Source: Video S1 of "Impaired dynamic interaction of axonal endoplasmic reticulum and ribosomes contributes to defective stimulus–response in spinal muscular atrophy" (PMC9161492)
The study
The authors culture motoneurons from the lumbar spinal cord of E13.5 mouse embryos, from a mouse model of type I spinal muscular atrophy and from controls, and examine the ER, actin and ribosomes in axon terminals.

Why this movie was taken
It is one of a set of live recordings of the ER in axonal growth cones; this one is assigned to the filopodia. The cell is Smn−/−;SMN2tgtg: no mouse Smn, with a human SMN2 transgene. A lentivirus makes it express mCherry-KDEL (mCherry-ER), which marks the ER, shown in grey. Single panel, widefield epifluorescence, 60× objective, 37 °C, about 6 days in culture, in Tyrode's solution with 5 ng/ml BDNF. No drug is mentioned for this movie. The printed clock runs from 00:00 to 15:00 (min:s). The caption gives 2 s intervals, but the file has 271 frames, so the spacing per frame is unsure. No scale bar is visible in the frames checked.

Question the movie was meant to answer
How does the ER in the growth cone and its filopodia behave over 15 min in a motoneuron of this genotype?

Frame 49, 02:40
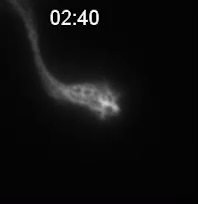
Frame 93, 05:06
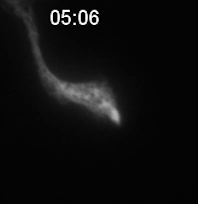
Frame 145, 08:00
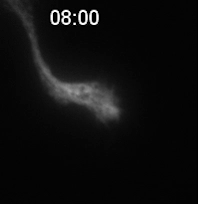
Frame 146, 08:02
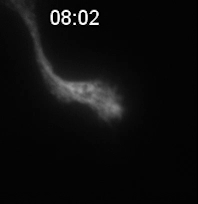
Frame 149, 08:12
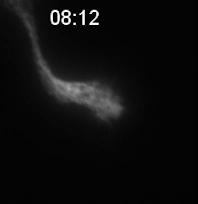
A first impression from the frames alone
ER filled the protrusion tip before the protrusion shortened. Seen: at 04:16 the protrusion is tapered and fairly dim. At 04:40 its tip reaches almost the same place but is broader and clearly brighter, with a dimmer stretch between tip and growth cone. Clear shortening shows only at 05:06 and 05:32. The notes explained the brightening as compaction by retrograde pull, but most of the early gain comes with little loss of reach. Inference: ER may be delivered to the tip, or held there, before the whole structure is pulled back, for example by microtubule entry or by tip-directed actin motors. Alternatives are a tip that thickens, flattens into focus or widens, since widefield sums depth.

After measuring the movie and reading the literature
ER keeps loading a protrusion before it shortens
In one growth cone of a mouse motor neuron, the ER signal in a protrusion kept rising for some 15-20 seconds while its length hardly changed, and the bright spot that followed formed partly because the outermost ER slipped inwards, before the whole protrusion shortened.

Two limits come first. The movie has no volume, membrane or microtubule marker, so whether ER is enriched over cytoplasm, and what moves it, cannot be tested. And the control movie went against a general rule: 0 of 1 quantified filopodium brightened before shortening.

What is seen is narrower. In 2 of 2 quantified protrusions of one Smn-deficient growth cone, ER signal rose while the protrusion's reach was nearly constant, before bulk shortening.

In the event flagged by the first reader, outer ER rose 16% between frames 80 and 85 while reach went from 28.3 to 28.8 px, and 11% between frames 82 and 85 at 28.6 to 28.8 px. From frame 78 to 84 a stricter window gains 12%, while the growth cone base and body lose a similar amount. The cell total and core texture are steady, so a global focus or exposure change does not explain it. Some of that gain belongs to residual lengthening, because at other thresholds reach still crept up, and a little may come from flanking filopodia.

The abrupt bright spot is a second step. The peak climbs from 110 to 157 at frames 84-87, together with a 1.6 px loss of reach. From frame 84 to 91 the distal end loses 2,202 units while the protrusion as a whole gains 2,217. The spot is thus about half inward slippage and half further arrival. At two of five thresholds reach is already 5% down at frames 88-89, before ER peaks at frame 90; fast shortening follows after frame 93.

The second protrusion gains 24% outer ER from frame 168 to 186, with reach 29.9 to 31.5 px. It also swung through some 30 degrees, so it is weaker support.

The simplest account is that ER enters with the cytoplasm as the protrusion thickens, and distal ER is then drawn in. ER-positive area rose as fast as ER signal and no bright front ran outwards. The brightening of the outermost tip leaves room for tip-directed delivery or retention, but nothing here tests it.

The source paper shows this cell in Fig. 1a every 3 min, missing the event, and plots one motion score per cell. Figs S1-S2 were read as legends only. It discusses actin-dependent ER entry into filopodia, and a review describes ER extension and STIM1-dependent entry; two originals were unavailable. ER entry is known. What remains is an order of events in one cell, which ordinary volume filling may explain.

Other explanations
1) Retrograde compaction alone, about 10%: against, net gain at f80-85 without loss of reach; for, it accounts for about half the axis gain at f84-91, most of f93-102, and the control filopodium (peak 44 to 64 while reach fell 65 to 49, f100-108).
2) ER-specific delivery or retention (microtubules, myosins), about 15%: for, net gain and an outermost tip that brightens; against, flat mean, no bright front seen moving from base to tip. No direct test possible.
3) Flattening into focus, about 8%: against, summed signal in a wide window should change little with focus (established optics) and core texture is steady; a local height change could still add to the f84-87 step and is not excluded.
4) Flanking filopodia folding in, or rotation into the window, about 7%: flanking filopodia are visible and the wider lower flank lost about 1,000 units at f78-84 (19,188 to 18,197), so some of the gain may come from there; near side regions changed little (+254, +160). The axis turned 34 to 38 degrees at f78-92, so the fixed strip gain is approximate.

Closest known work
Nearest opened: PMC9161492 (source, keyword passages): ER movement in growth cone filopodia depends on actin, with myosin VI from the group's earlier work; same cells, no timing of filling against shortening found. PMC7025499 (review, opened at keyword passages): dynamic ER tubules extend ER into the growth cone periphery, and loss of STIM1 reduces ER translocation into filopodia; same kind of event, no timing in passages read. PMC3907062 (opened at keyword passages): STIM1 and filopodial calcium, no ER amount traces in passages seen. PMC6595949 and PMC6569719, cited there, were tried and are not in the open collection. PMC11338522 and PMC6792018: abstract openings only. What is left as new: only the order (ER still rising at near-constant reach, then distal slippage, then shortening), in 2 events of one cell.

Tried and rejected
A check: wrong coordinate window, discarded. Global focus, exposure, saturation and splice artefacts: rejected for f78-93. Compaction alone: rejected for the early gain. Base-to-tip bright front: not seen in the kymographs. Lags by cross-correlation are short (ER amount 1-3 frames behind reach) and failed at threshold 80 in event 2 (15 frames, r=0.28); the control's peak lags reach by 12-13 frames with weak correlation (0.51-0.75). ER/actin ratio in the SiR-actin movies: not attempted, displayed colours saturated and no comparable event in the frames viewed. No genotype comparison from one cell each.

